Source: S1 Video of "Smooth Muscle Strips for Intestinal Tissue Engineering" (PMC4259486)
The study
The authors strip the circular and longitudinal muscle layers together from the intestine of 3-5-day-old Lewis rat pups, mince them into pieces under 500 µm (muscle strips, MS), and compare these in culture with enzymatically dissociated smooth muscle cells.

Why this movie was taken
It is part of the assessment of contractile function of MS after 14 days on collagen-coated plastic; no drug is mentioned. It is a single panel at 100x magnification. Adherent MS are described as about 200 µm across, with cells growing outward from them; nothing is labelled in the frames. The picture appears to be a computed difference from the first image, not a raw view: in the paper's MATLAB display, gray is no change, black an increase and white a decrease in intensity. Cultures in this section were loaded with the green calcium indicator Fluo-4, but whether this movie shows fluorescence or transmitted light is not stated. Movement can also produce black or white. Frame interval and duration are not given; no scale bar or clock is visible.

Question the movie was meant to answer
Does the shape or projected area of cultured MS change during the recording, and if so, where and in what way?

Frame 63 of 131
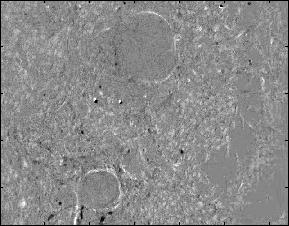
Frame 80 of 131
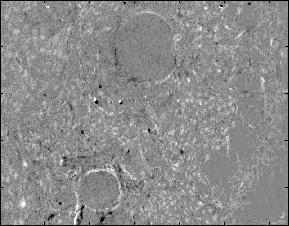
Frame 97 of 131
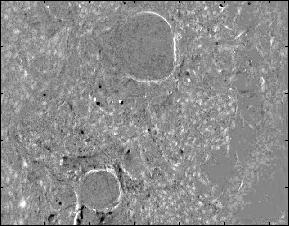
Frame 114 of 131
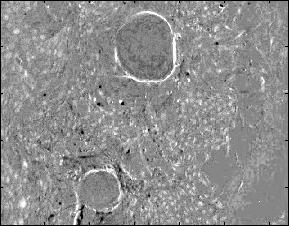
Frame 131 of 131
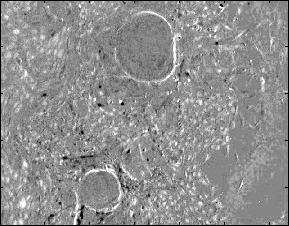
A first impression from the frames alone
Left margin switches from outward or neutral to strongly inward in one beat, with a strand pulled at the corner. The left edge is dark in relaxation through 79-82, only speckled dark by 105-108 and never clearly pale in beats 2-4. At 112 it is brightly pale, and a thin pale line runs outward from the lower-left corner. A change this abrupt is hard to attribute to slow drift alone. It may be partial detachment of an anchor, or first activation of a silent sector. The strand may be an outgrowing cell or process carrying load. It weakens as the rim relaxes, which favours elastic loading.

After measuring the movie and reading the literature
Left edge always beat; fifth beat pulled harder
The left side of this pulsing piece of gut muscle did not suddenly start to move: it moved inward in all five recorded beats, which the subtraction display hid, and in the fifth beat it moved about twice as far, for a reason this movie cannot show.

What this movie cannot settle comes first: why the left side moved further on the last beat. There is no sixth beat, no raw image and no calcium signal for that margin, and the other four movies show different fields.

The strip beats five times, every 22-24 frames, about 3.8 s on the paper's time axis. The first reader saw the left margin turn from dark or neutral to strongly pale on the fifth beat and proposed a failing anchor or a silent sector switching on. The colour change is there. The switch is not. The display subtracts frame 2, which falls within a relaxation, so grey does not mean still. Comparing each beat with its own trough, the left margin moves inward in five of five beats (24.6, 25.4, 30.4, 27.9, 62.4; no background window exceeds 5.9). The corner strand shifts above background in four of five beats (3.4, 12.0, 16.0, 10.7, 25.6); its first-beat shift is lost in noise.

The fifth beat differs in size. The left margin roughly doubles by three measures (2.3, 1.9, 1.9 times), as does the lower-left corner (1.8, 1.7, 2.3). The right and bottom do not grow. I first suspected clipping at white, which is worst on the right. A band-width measure that clipping affects little still gives 1.07 for the right and 0.64 for the bottom. So the increase is probably left-sided, although my rim totals (1.12-1.36) fall below the roughly 1.6-fold larger area fall that I read from the authors' plot. Something is undercounted, and a uniform stronger beat is not excluded.

Anchor failure is not shown. The left edge is returning when the movie stops and has recovered half its excursion in 14 frames, faster than the right; but it recovers more slowly than in its own earlier beats, so this evidence is mixed. First activation is excluded for the lower-left. For the upper-left arc, one measure suggests new movement (67 against -23 to +30) and another finds none.

The paper pictures this moment, with the left rim and strand, and plots the fifth cycle as the largest, without comment. Uneven and directional contraction is known in gut muscle cultures (PMC5931477, PMC6131399). What remains new is one side-biased beat in one strip: a modest observation, cause unknown.

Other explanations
(1) Partial anchor failure. For: about 2x left-sided excess in 1 of 5 beats. Against: left and strand moved before; left recovers 51% in 14 frames and is still returning (right 31%). But left recovery was slower than in its own beats 1-4 (152, 118, 107, 67%), which weakens that argument. The decisive test, where the edge rests before a sixth beat, cannot be run. 0.1.
(2) First activation of a silent sector. Lower-left: excluded, it moved in 5 of 5 beats. Upper-left arc: one measure for, one against. 0.05.
(3) Stronger activation of an already active left sector in beat 5. Fits the left bias; no calcium data here. 0.3.
(4) Uniformly stronger beat, bias caused by clipping and non-linear edge contrast. For: clipping on right, top and bottom. Against: width measure still gives right 1.07x, bottom 0.64x. 0.3.
(5) Small rigid rightward shift added to the beat: would raise left and lower right. Against: right rim pales too, but a sub-pixel shift is not excluded. 0.2.
(6) Display gain, splice or repeated frames alone. Against: near-constant frame-difference noise (about 11-15) and regular timing. 0.03.
Remainder: mixtures.

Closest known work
PMC4259486 (source, opened): same event, pictured and plotted as the largest area cycle; no regional analysis. PMC5931477 (opened, passages only): nearest other paper; periodic gut muscle cultures with optical-flow displacement maps, calcium spreading from one part to another, non-uniform displacement. Same: regional motion in contracting gut muscle culture. Differs: isolated muscularis cells; no one-beat change of a margin in the passages read. PMC6131399 (opened, passages only): rhythmic contraction mainly along one axis (area 0.943). Differs: scaffold scale, not beat by beat. PMC4740389 (search opening only, not opened): coupled-oscillator model with spatial noise. Left as new: only that one side of one strip roughly doubled its excursion in one beat out of five.

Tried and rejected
Width measure at threshold 25: rejected as contaminated by background texture (all-rim ratio 0.08, contrary to the plotted area), although it too gives left 1.77x and right 0.58x. Width at threshold 40 gives an all-rim ratio of only 1.12 and integration 1.36, both below my 1.6x reading of Fig. 6; so my rim measures undercount beat 5 somewhere, probably where it is clipped, and the left bias may be overstated. My first reading that clipping mostly explains the low right and bottom growth was narrowed after this test. Smaller MS: no clear beat-locked rim signal (-1.2 to +2.1). Right gain 0.57 on unclipped pixels is partly an effect of an already displaced edge. Upper-left recruitment rejected as unestablished.

